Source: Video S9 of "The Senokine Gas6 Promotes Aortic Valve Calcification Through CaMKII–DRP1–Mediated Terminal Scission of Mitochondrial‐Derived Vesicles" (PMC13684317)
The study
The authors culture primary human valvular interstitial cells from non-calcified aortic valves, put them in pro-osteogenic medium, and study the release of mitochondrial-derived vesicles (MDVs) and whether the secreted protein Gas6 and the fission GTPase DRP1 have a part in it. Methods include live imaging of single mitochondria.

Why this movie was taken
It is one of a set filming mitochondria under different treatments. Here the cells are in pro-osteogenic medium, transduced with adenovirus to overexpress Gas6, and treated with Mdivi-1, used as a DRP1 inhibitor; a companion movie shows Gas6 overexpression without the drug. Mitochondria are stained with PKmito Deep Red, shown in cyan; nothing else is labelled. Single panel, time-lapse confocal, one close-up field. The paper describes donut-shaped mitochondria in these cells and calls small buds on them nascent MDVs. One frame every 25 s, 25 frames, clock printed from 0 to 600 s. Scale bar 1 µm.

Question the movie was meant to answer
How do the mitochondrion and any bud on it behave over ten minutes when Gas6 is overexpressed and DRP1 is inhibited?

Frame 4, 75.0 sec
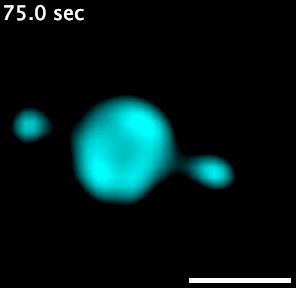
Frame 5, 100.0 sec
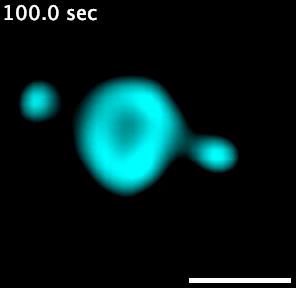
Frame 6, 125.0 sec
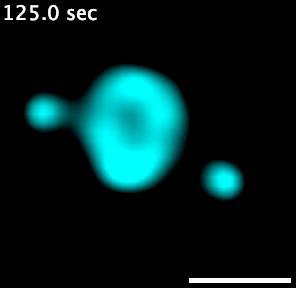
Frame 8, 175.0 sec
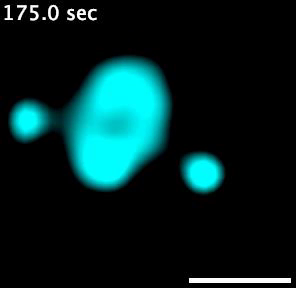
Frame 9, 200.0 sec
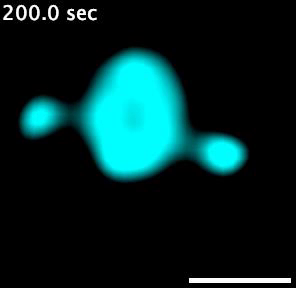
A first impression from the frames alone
The two necks tend to alternate: the first bud's neck is weakest when the second body is linked. When the second body is linked, the first bud's neck is absent (75-100 s), dim to faint (200-250, 450 s), or almost gone (275 s, after the opposite stalk had become very broad). When the second body is visibly separate, the first neck is usually broad (125-150, 300, 350-425 s). The note at 300 s called the necks independent, but the whole series suggests opposition. Inference: the donut may be caught in a tug-of-war between two anchored bodies, shifting or bulging toward one and stretching the other neck. Alternatively, a limited amount of slack membrane or inner membrane may be shared between them. Exceptions are 25-50 s (both weak), 325 s (both visible), and after 500 s (first neck stays thin with no second body seen), so the coupling is not strict.

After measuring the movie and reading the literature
Donut nearer one body dims the other link
In one filmed ring-shaped mitochondrion, the loose alternation between its two side links is most simply explained by the ring sitting nearer one small body or the other, with each link dimming as its gap widens; the cause of the movement is untested.

What could not be tested comes first. The raw z-stacks are not available, no second mitochondrion with two flanking bodies was found in the 5 other movies opened, and nothing in the images reports force. Everything below is one mitochondrion.

A ring-shaped mitochondrion lies between two small stained bodies. The first reader noticed that the first link tends to be weakest when the second is present. I measured each link as the highest brightness level that still joins body to ring. In the reader's window the first link reads 0-75 in the 8 frames with the second linked, and 42-148 in the 8 with it separate; 5 of the 8 separate values exceed every linked one. The correlation is -0.60 (n=16), or -0.46 (n=19) over all measurable frames, with p of 0.04 and 0.09 after allowing for smoothness. Frame-to-frame changes are not significantly opposed. It is a tendency.

The simplest account is position. Each link dims with its own gap (-0.92, -0.90), and the ring's place between the bodies predicts the two links with opposite signs in 6 of 6 outline settings. Once position is removed, no opposition remains (+0.13 to +0.31). In the 5 frames without a second body, the first link is thin although nothing competes with it, and its gap is long. In S6, a mitochondrion with one link shows the same gap rule (-0.81).

Several measurements weaken this. With tighter outlines, opposition given the first gap alone reaches -0.50, and the bootstrap interval is wide (-0.44 to +0.50), so leftover coupling is not excluded. Distance is not everything: at matched gaps of 44-52.5 px the first link is present in 7 of 9 frames, the second in 0 of 4. Gap and link strength also share pixels, although centroid distances give similar if weaker relations (-0.60 to -0.78).

The reader's first idea, that the ring shifts towards one body and stretches the other link, is half supported: the shift and the gap are seen, anchoring and pull are not. The second body is the most mobile object and is gone from view by 500 s. The reservoir idea is not supported. Blur alone does not create the links in a pasting test, which is a lower bound.

The paper's passages describe tethering and not this pattern; no figure image could be opened. The nearest opened paper, PMC10998583, already reports tubules on donut mitochondria that retract or divide, and force-driven tubulation. What remains is a small geometric description of one case.

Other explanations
1. Tug-of-war between two anchored bodies. Shares the measured geometry, so not excluded. Against anchoring: the second body is the most mobile object (median step 22 px; bud 1 9 px; donut 12 px), enters from the edge of the field, and is unseen in the last 5 of 25 frames. Force untested. About 12%.

2. Shared slack or membrane reservoir. Predicts opposition at fixed position and a thick first neck without the second body. The second fails in 5 of 5 frames. The first is unsupported for position (6 of 6 settings positive) but the d1-only partial turns negative at tighter outlines, and power is low. About 6%.

3. Blur alone. Pasting isolated bud images beside the donut gives near 0-1 beyond about 35 px, where neck 1 is present in 15 of 17 frames and neck 2 in 4 of 14. The black level is clipped, so this is a lower bound; blur may add to the slope. About 3% as sole cause.

4. Tilt, focus or display scaling. Total brightness correlates with neck 2 (+0.56) but not neck 1 (-0.14), so part of neck 2's visibility may be brightness. Tilt cannot be excluded without the stacks. About 4%.

5. Chance in a short smooth series. Neck-neck p=0.04-0.09 with surrogates; frame-to-frame changes not significant. About 5%.

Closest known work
PMC10998583 (opened, passages), the nearest: tensile force drives thin tubules that then retract or divide (19.5% of tubules divided), and it reports donut mitochondria closing after tubulation, followed by tubule retrieval or tail-autotomy fission, without stimulation. Same: thin links on donuts that lengthen and reverse. Differs: no passage read describes two opposed links or link strength against donut position. What is left as new here is only the gap-link relation on both flanks of one donut.
PMC3359327 (opened, passages): repeated joining and parting of neighbouring mitochondria, including kiss-and-run. Same: recurrent contacts. Differs: no gap-link relation, no donut.
PMC7478960 (abstract only): KIF5B-driven tubulation; nucleoid transport.
PMC11371665 (abstract only): donut mitochondria and MDVs in osteoblasts; no neck dynamics in the abstract.

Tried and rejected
First core mask swallowed necks or a bud in broad-stalk frames (250, 275, 350 s); replaced by a larger disk, and dropping frames 11, 12, 15 left -0.63. Six outline settings tried: results given position are stable, results given d1 alone are not (+0.21 to -0.50). Residuals of neck 1 from a distance curve show no difference between linked, separate and absent (-1.0±11.8, +0.9±19.9, 0.0±10.4), but that curve was fitted to the same frames. Blur-only pasting test not sufficient. Time trend: partial neck-neck given time is -0.70 to -0.62, so not a trend effect. S6 automatic detection picked the wrong peak in frames 18, 19, 22 (removed) and none in 3 and 5; late S6 frames alone give -0.63. S8, S5, S7 and S3 viewed: no measurable two-flank case.

